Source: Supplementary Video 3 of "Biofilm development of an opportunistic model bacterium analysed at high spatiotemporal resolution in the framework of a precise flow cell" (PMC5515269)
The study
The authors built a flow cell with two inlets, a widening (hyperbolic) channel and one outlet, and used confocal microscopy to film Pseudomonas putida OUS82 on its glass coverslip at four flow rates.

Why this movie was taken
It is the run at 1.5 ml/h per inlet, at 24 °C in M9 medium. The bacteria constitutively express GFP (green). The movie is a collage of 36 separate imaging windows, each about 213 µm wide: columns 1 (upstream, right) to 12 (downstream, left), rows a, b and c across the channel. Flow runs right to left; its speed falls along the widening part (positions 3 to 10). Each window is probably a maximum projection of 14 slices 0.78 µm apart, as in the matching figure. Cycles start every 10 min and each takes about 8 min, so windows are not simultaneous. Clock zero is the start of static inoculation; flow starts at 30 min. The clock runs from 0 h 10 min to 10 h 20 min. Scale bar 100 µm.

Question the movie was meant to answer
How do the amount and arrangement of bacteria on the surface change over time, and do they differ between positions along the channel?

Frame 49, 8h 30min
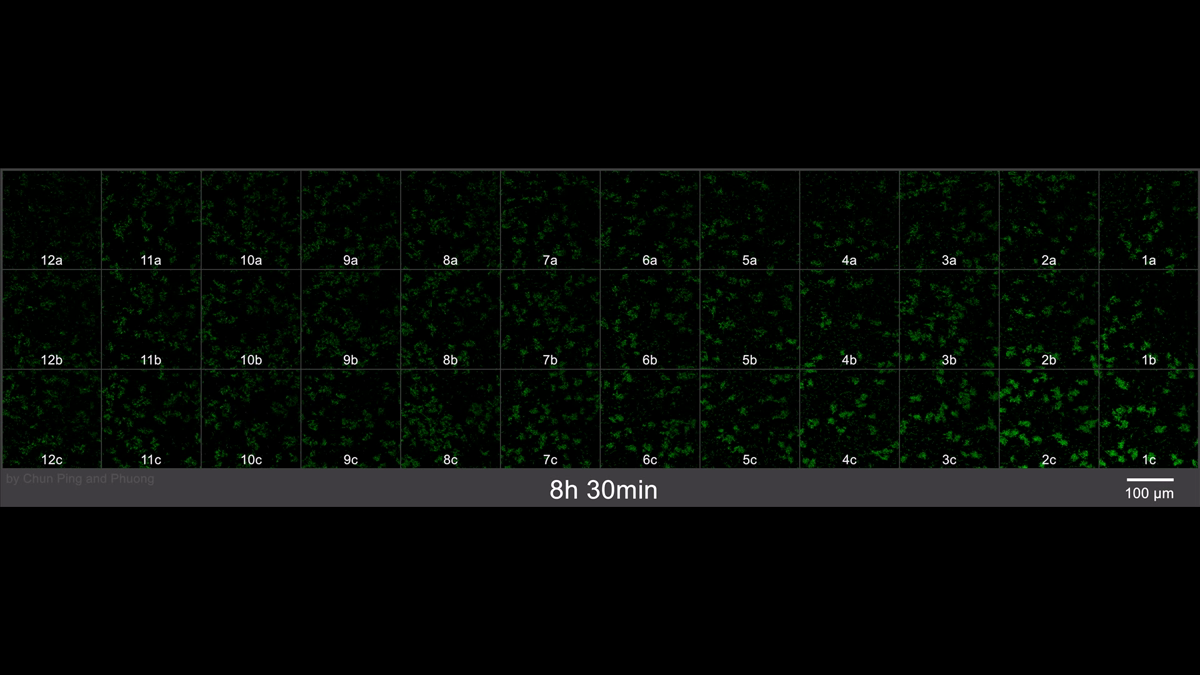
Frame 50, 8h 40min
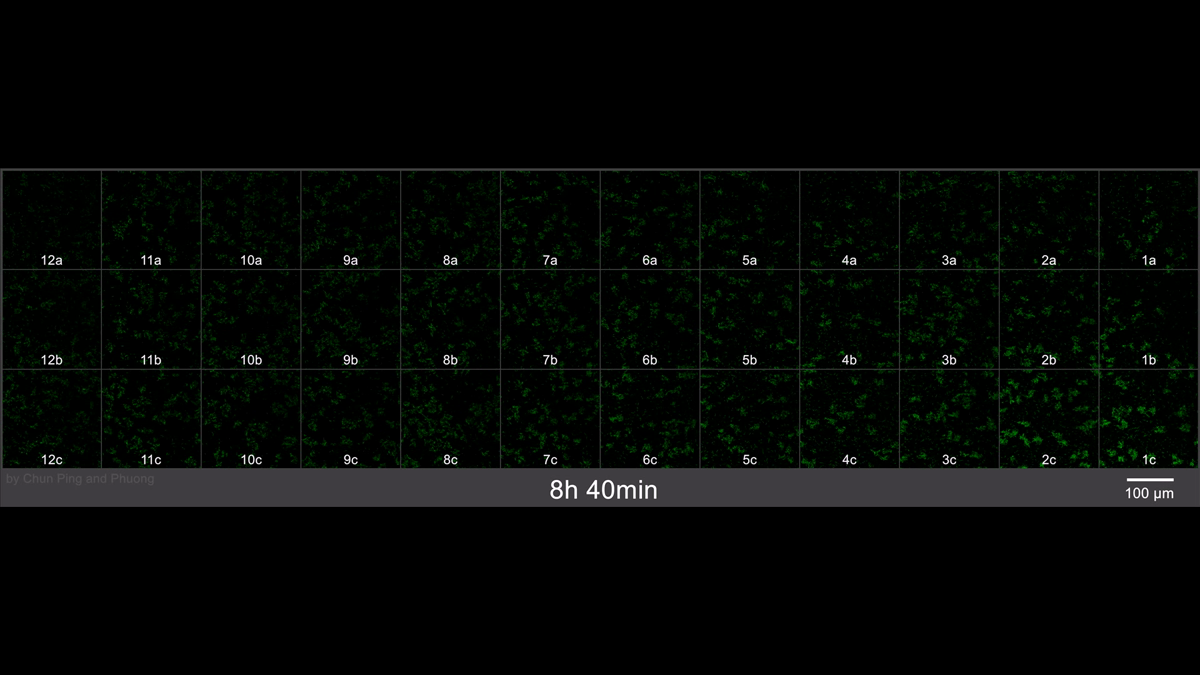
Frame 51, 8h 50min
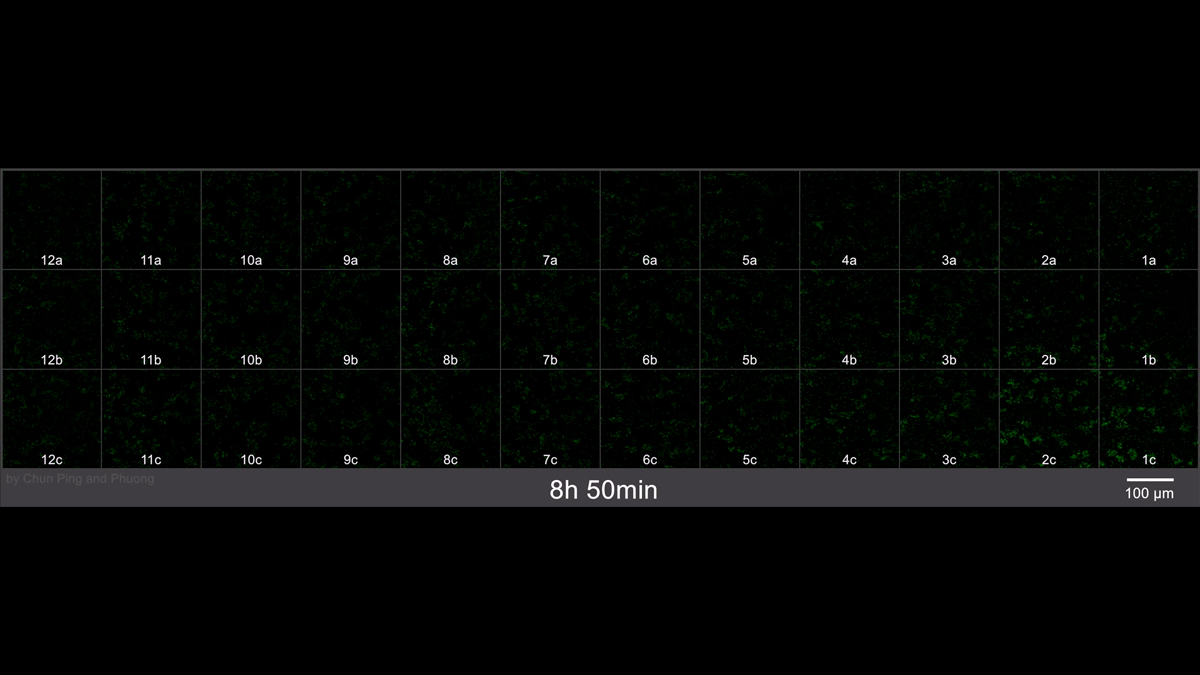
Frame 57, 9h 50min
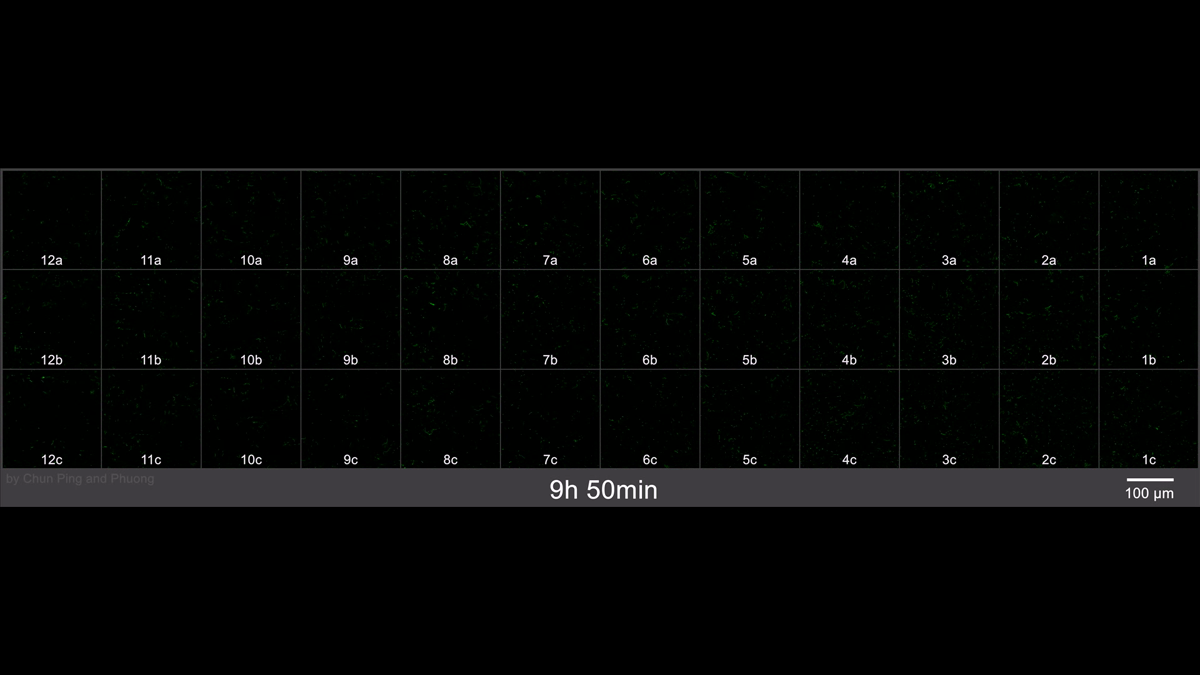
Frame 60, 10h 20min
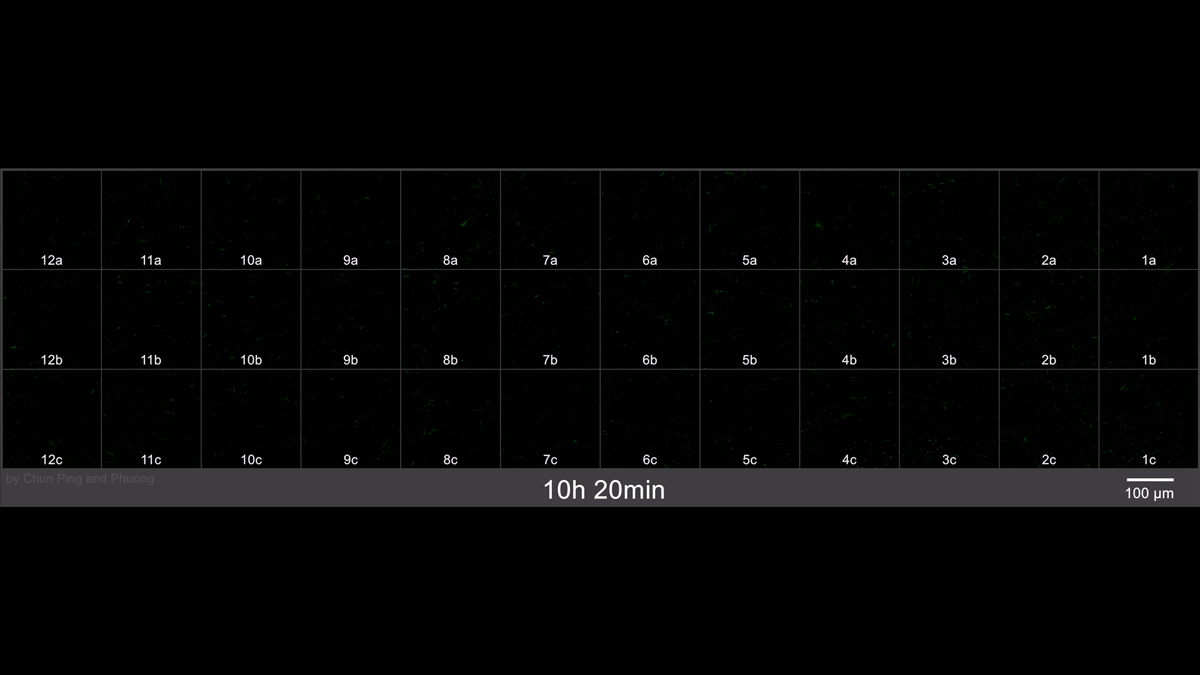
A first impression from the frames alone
Survivors do not regrow after the biofilm has gone, although competition should have eased. Seen: from about 9 h 20 to 10 h 20 min the remaining cells fade or thin, with no colony regrowth. A similarly sparse population early in the run brightened clearly within an hour. Inference: if colonies dispersed only because their own biomass used up the supply, the loss of that biomass should restore it. Absence of regrowth suggests that the shortage persists (for example consumption in the inlet lines, stopped flow or an exhausted reservoir), that survivors are in a lasting dispersal or lag state, or that they are no longer viable. One hour is short, so lag remains possible.

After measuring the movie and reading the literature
Leftover bacteria keep fading after the biofilm dissolves
After this bacterial film broke up, the cells left on the glass started no new colonies in the last hour of filming: most left and nearly all tracked cells that stayed grew dimmer, but cells were still leaving, so the movie cannot say whether food or oxygen was still short.

What cannot be tested comes first: the movie holds no oxygen, flow or viability record and stops at 10h20, so the cause of the missing regrowth stays open.

The observation holds. From 9h20 to 10h20 the objects on the glass fall about tenfold and all 12 columns decline. Early cells at similar density brighten. Of 2837 spots at frame 54, 130 are seen in every frame to the end and none rises by half; on frames 3 to 9 the same measurement finds 367 of 424 rising. Among isolated spots, 3 of 107 rise late against 375 of 445 early. Selecting spots backward from the last frame gives the same dimming, and spot width is constant through the window. Fading is not universal: a few spots brighten, and the last step shows no further dimming.

The interpretation goes further than the pixels. The first reader asked why cells do not regrow once the biofilm has gone, but it is still going. Signal halves every 17-25 min, faster than doubling times of 47-71 min. About half the spots are lost per step and 21-41% are new. The movie ends in the tail of dispersal. Retained cells gain no signal, which fits a lasting dispersal or starvation state; a cell that releases its daughters, or whose GFP fails in low oxygen, would look the same.

The other runs give mixed support. At 4 ml/h, 0 of 468 retained spots rise, and decline continues for 3.5-4 h after the peak. At 0.5 ml/h the glass stays sparse for nearly 2 h, with two brief bursts of cells, but too few spots are retained to test fading (16 of 731). At 0.1 ml/h the downstream columns refill from 420 to 660 spots in 40 min; 19% were already in place, so most are newcomers or have moved, with some growth possible.

On cause, an empty reservoir is unlikely, since onset came after very different infused volumes. Consumption in inoculated inlet lines is plausible but unmeasured. Death is unsupported.

The paper reports total dispersal, plots this run's decline to the end and calls re-establishment unclear. Fig 5 was not opened. Starvation-triggered release is known in P. putida; another P. putida paper expects left-behind cells to resume growth, and S. aureus regrew in 8 of 13 conditions. What is left as new is the spot-level measurement: real, modest, and in need of longer filming with oxygen and viability records.

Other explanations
All mechanisms below are untested. Rivals can coexist with the best explanation, so the percentages are not exclusive.
1. Supply still short because of biomass upstream (about 25%). For: the inoculum filled the tubing from valves to inlets, which is PTFE of low gas permeability; the 0.5 ml/h run receives bursts of spots after clearing (frame 56: 947; frame 59: 556), compatible with a remaining source. Against: the source of the bursts is unknown; growth did not differ along the channel and the authors argue nutrient flux was not limiting.
2. Exhausted reservoir or stopped pump (about 5%). Against: onset of dispersal at about 6.5 h (0.1 ml/h, 7a), 7.6 h (1.5) and 9 h (4.0) means about 0.6, 11 and 34 ml per inlet (my arithmetic), and the set-up allowed media to be replenished. A pause cannot be excluded.
3. Dead survivors (about 3%). Indirect evidence against: dead cells did not increase in starved P. aeruginosa biofilms. No stain here.
4. Optical dimming: bleaching or oxygen-poor GFP (about 20% as a major part of the fading; cannot explain loss of cells). For: a green protein dims in oxygen-poor biofilms. Against bleaching with normal GFP synthesis: early spots brightened 2.4-fold under the same imaging cycle; bleaching without synthesis remains possible.
5. Ordinary lag (open). The 4 ml/h run shows none recovering in 3.5-4 h but is itself still declining; the 0.1 ml/h refill leaves lag possible.
6. Progressive focus loss (under 5%): spot width is constant over the window.

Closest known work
Nearest: PMC5515269 (source; opened). Same data; it plots the decline and leaves re-establishment open. Left as new: spot-level tracking showing that 104 of 107 isolated retained spots did not gain half again in signal.
PMC4309448 (opened, passages): P. putida microcolonies collapse through putisolvins, and the authors suggest this allows the left-behind population to resume growth; a contrary expectation under other conditions.
PMC5741744 (opened, passages): starvation and the stringent response drive P. putida KT2440 dispersal through BifA, LapG and LapA; multiwell cultures, no survivor tracking.
PMC3419228 (opened, passages): glucose-starved P. aeruginosa flow cells lose up to 60%, the remainder without more dead cells.
PMC8459498 (opened, passages): P. aeruginosa cells remaining after days of starvation include genetic variants; far longer times.
PMC12844980 (opened, passages): S. aureus under flow, regrowth after exodus in 8 of 13 conditions; so regrowth and its absence are both known outcomes.
PMC11627390 (opened, passages): V. cholerae, about 75% of biovolume disperses and a subpopulation remains; mNeonGreen dims, probably from oxygen depletion. Static.

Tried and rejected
Bulk signal as a test of regrowth: rejected, loss is two to four times faster than growth. Raw 7x7 signal can be biased by departing neighbours: repeated on isolated spots with local background removed, same result. Bias toward initially bright spots: checked by selecting backward from frame 60, same dimming. Progressive focus loss: not supported. Regrowth at 0.1 ml/h, columns 8-12: 420 spots (frame 43) to 660 (frame 47), only 19% of the last were already in place; 79 of 420 retained, median 1.07 but upper tenth near twofold, so some growth is possible. From frame 41, 21 of 207 retained have median 1.35, but that spans an intensity dip at frame 42. 0.5 ml/h bursts: mostly gone within 10-20 min, so not regrowth. My earlier wording that retained cells fade at the three higher flow rates was too wide and is withdrawn: 0.5 ml/h cannot show it. Frames 50-52 left out because of the frame-51 dip.

